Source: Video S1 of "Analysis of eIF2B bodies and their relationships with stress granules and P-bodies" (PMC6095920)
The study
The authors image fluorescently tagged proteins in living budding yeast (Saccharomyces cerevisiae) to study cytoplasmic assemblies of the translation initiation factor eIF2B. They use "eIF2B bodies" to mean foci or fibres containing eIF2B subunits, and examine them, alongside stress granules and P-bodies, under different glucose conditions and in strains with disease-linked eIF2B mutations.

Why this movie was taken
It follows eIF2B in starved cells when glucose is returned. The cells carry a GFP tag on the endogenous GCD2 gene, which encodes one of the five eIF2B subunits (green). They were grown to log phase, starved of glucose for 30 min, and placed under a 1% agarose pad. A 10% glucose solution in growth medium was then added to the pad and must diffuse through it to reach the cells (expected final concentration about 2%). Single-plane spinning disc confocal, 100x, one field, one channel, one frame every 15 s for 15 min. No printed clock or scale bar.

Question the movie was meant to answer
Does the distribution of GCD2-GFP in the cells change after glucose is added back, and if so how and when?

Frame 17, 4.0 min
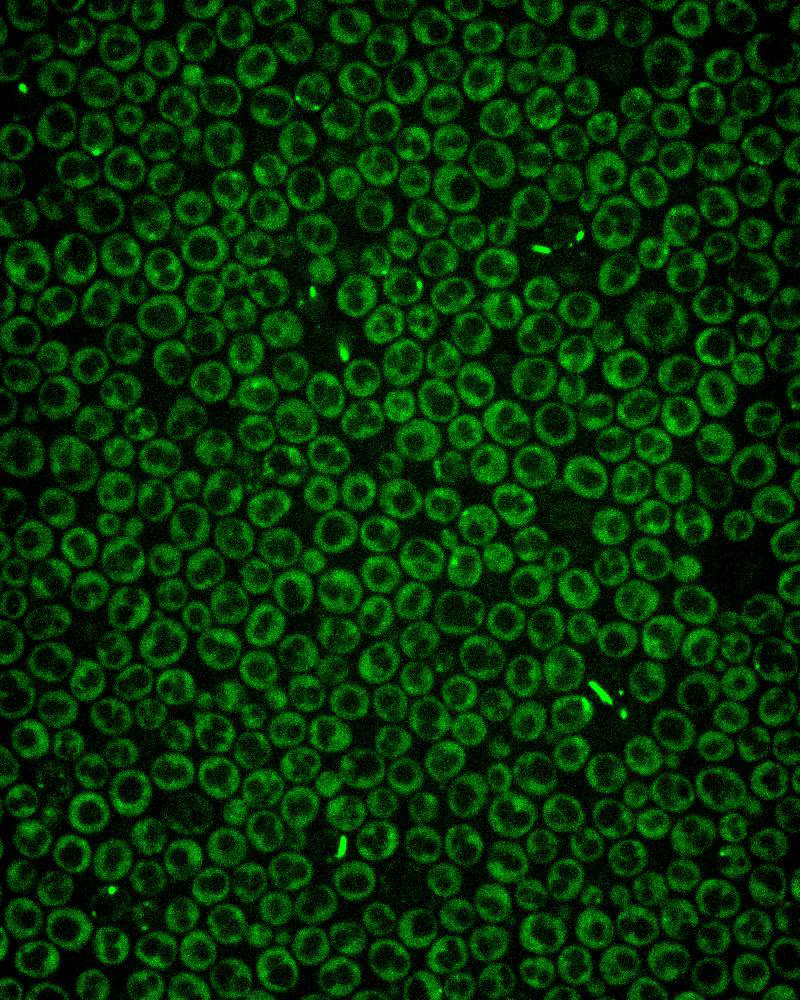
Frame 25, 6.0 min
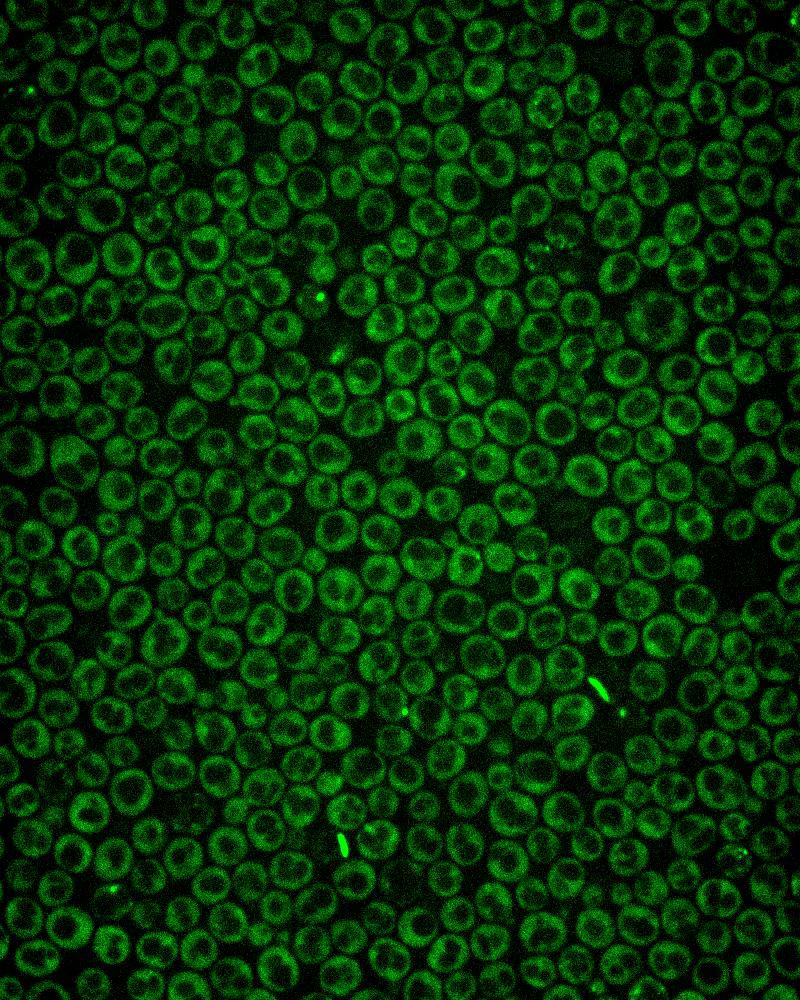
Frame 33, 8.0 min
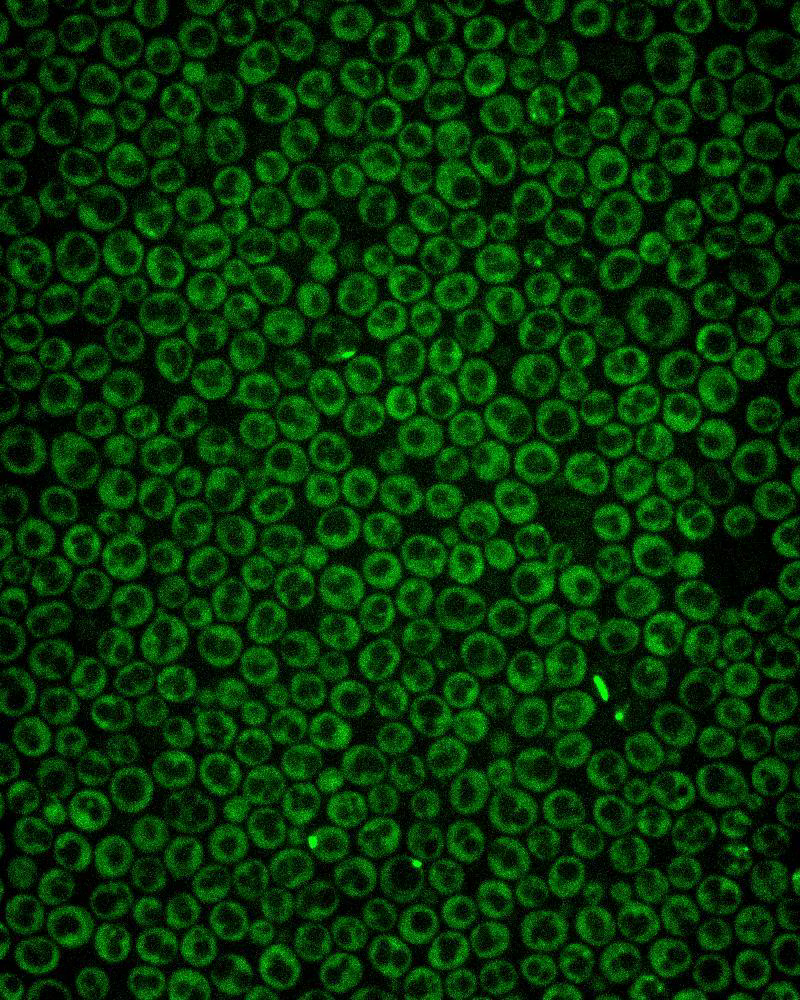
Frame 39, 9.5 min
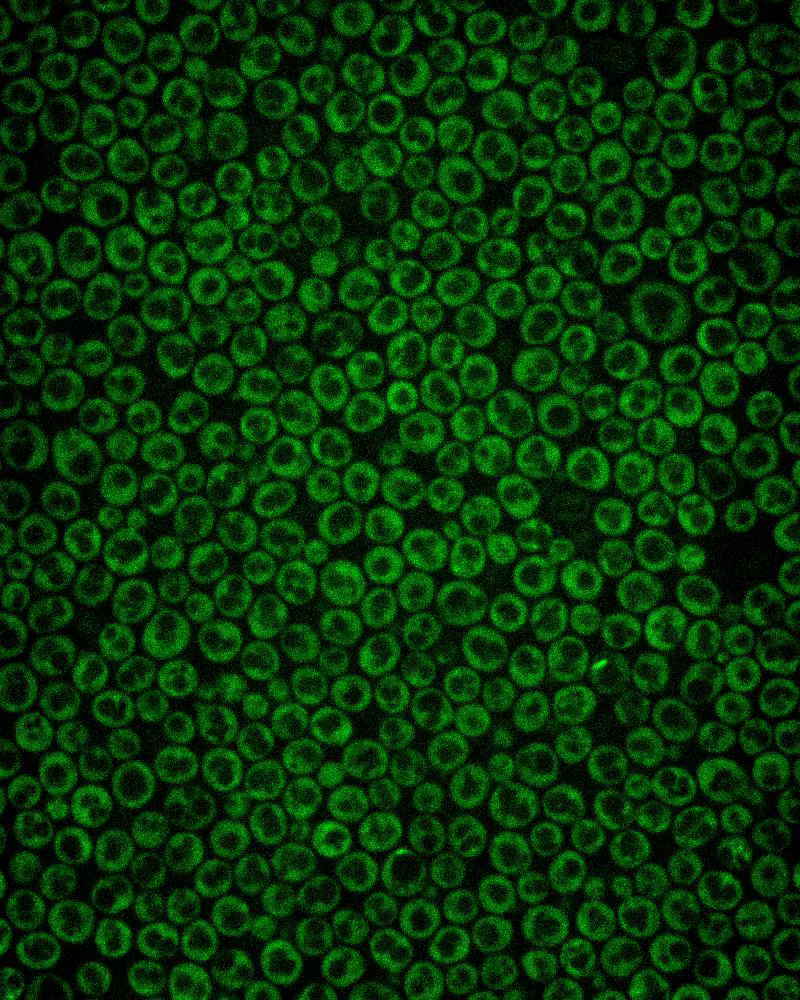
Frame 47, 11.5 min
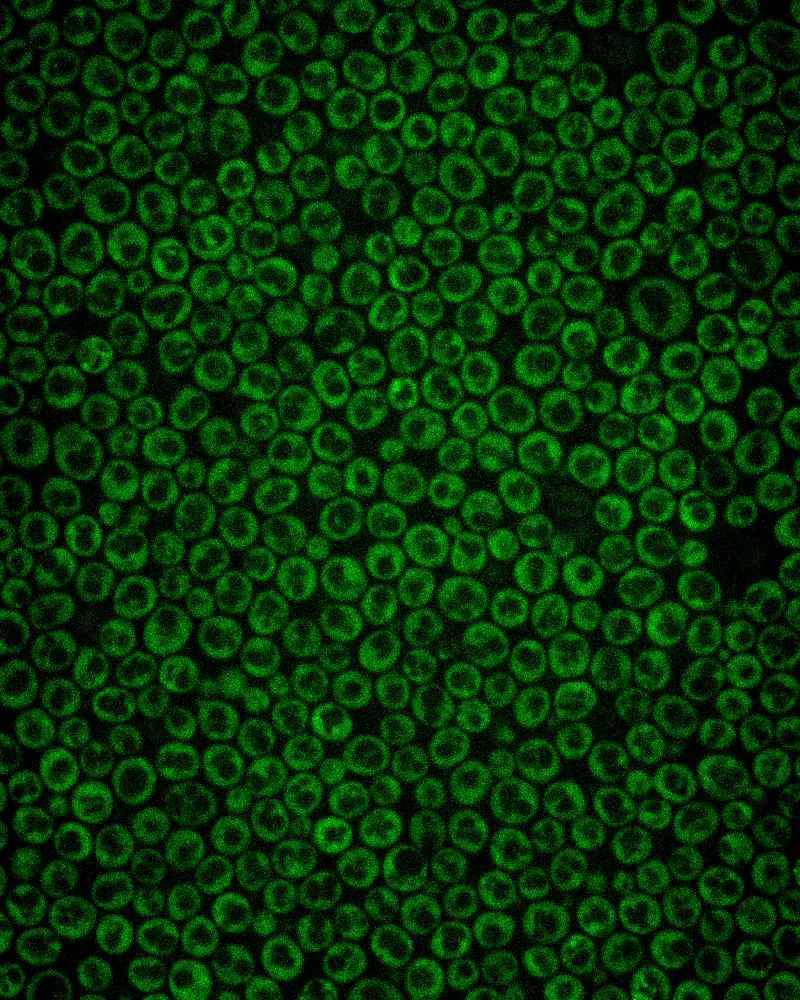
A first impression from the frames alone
The minutes-long stagger in dissolution is too long for a glucose front crossing the field. Seen: large bodies go near 5 min in the upper dim cells, about 8 min in the dark gap, about 8.5 min in the lower-left cell and 11 min in the lower-right cell. Established knowledge: yeast cells are roughly 5 micrometres across, so this field is on the order of 100 micrometres wide, and a small sugar diffuses that far in water or dilute agarose in roughly ten seconds. Inference: diffusion through the pad can set a delay shared by the field, but probably not minutes of difference within it. The stagger is then mostly intrinsic to the cell or the body: energy recovery, body size or packing. The notes listed diffusion as a contributor; this weakens that for differences between cells.

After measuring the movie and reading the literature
Starved yeast neighbours recover minutes apart after refeeding
When sugar is returned to starved yeast, clumps of a protein-making factor vanish at times that differ by minutes, even between neighbouring cells, and the order does not follow a wave of sugar sweeping across the picture.

No tracer or step-change control exists, so local differences in glucose supply cannot be excluded. What can be tested is whether timing follows position.

Starved yeast gather the translation factor eIF2B into rods and dots that dissolve when glucose returns. The reader saw large bodies vanish minutes apart and argued that diffusion across the field is too fast to explain it.

The stagger is real at three of four sites: the dark-gap cell, lower-left rod and lower-right rod lose bodies at 8.0, 8.25 and 10.5 min. The fourth is wrong. The upper cells' rods wander out of the plane near 5 min, and bodies are seen until 6.25-7.75 min. Their cytoplasm half-refills only at 9.0-9.7 min, against 6.9 in the gap cell and 10.4 at lower right.

Position explains little. In S1, 50 foci-bearing cells show no trend with x or y. Video S2 carries a pH sensor that brightens as each cell responds. Among 109 cells, half-rise varies by 1.09 min SD and a plane explains 2% of the variance. Of 47 pairs one cell width apart, 22 differ by over a minute. Against this, nearest cells are somewhat more alike than chance, and a gradient of up to about a minute is allowed.

The reader's reasoning was weaker than the conclusion. Relaxation over 100 um takes 8 s, but a front arriving sideways can lag 25-120 s over that distance (calculated). The measurements rule out a front of several minutes.

What sets each cell's time is untested. pH timing does not significantly predict foci loss (rho 0.22, n=24, CI -0.22 to 0.60), and the link with focus brightness (rho 0.43, n=44) weakens to 0.28 (p=0.10, n=35) when early losses are dropped. Energy, size and packing remain inference.

One pattern stands out: foci-bearing cells recover pH later than their foci-free neighbours in 26 of 33 comparisons (half-rise) and 29 of 33 (onset), by about a minute. It rests on one compressed movie, and cause and effect are not separated.

The source paper plots the per-cell spread in Fig 3a and attributes the common lag to diffusion and uptake. Fig 1 shows no repletion. Wide per-cell spread in dissolution was already reported for Gln1 filaments (18 min, SD 11.6, n=65). The finding is a modest clarification of a known kind.

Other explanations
1. Glucose front as main cause, about 5%. For: small y slope in S2 onset before deduplication. Against: S1 shows no trend; a deduplicated plane explains 2% of variance. The reader's 'ten seconds' is not safe alone: L2/2D is 8 s for 100 um, but a threshold front from an edge 0.4-1.8 mm away lags about 25-120 s per 100 um (calculation assuming D=600 um2/s). The data, not that estimate, exclude several minutes.
2. Bodies leaving the single plane, about 10% as main cause, certain as a contributor. For: 3 of 3 upper cells flicker; 5 of 24 S2 cells 'lose' foci before pH onset. Against: cytoplasm refill and pH rise are whole-cell signals and are also staggered.
3. Local glucose supply (crowding, pad contact), about 10-15%. For: nearest cells are more alike than chance. Against: 22 of 47 near pairs still differ by over 1 min. Not excluded.
4. Bleaching, under 2%. Against: field percentiles fall gradually while rods vanish within a few frames and their cytoplasm brightens.

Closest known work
NEAREST: PMC4011332 (opened, passages). Gln1 filaments dissolve about 18 min after glucose return, n=65, SD 11.6 min; it also states extensive cell-to-cell variation in the response to energy depletion. Same: large per-cell spread in dissolution after refeeding. Different: another enzyme, 4 h starvation; no position test in the passages read.
PMC6095920 (opened, source): same spread in Fig 3a.
PMC7358136 (opened, passages): eIF2B filaments dissolve in under 10 min after nutrients return; pH-driven; no per-cell timing in the passages read.
PMC8641951 (opened, passages): CTP synthase assemblies disassemble over about 30 min, while pH is cited as recovering in about 2 min.
PMC11920827 (opened, passages): proteasome condensates fall within 10-11 min and move in and out of focus, the same pitfall.
PMC7449696 (opened, passages): single-cell pH recovery after heat stress correlates with chaperone level.
PMC13622002, PMC12642563 (abstract openings only): arrester and recoverer states.
LEFT AS NEW: only the test against position, and the later pH recovery of foci-bearing cells in S2.

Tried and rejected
Threshold segmentation missed about half the cells; replaced by blob centres. S2 pair and slope tests were first run with duplicate detections; 50 were dropped and the tests repeated. The 5 min reading of the upper cells was rejected on frame-by-frame viewing. Loss times were checked on ten S2 strips: those at 8-11 min look right, the 12.5 min case has a bright neighbour in the crop and early losses are less sure. Dropping losses before 5 min cuts the S2 loss SD from 2.70 (n=24) to 1.37 min (n=19), so my earlier statement that loss is far more variable than pH (SD 0.82) is withdrawn. Calling the lower-left pair 'touching' is also withdrawn.

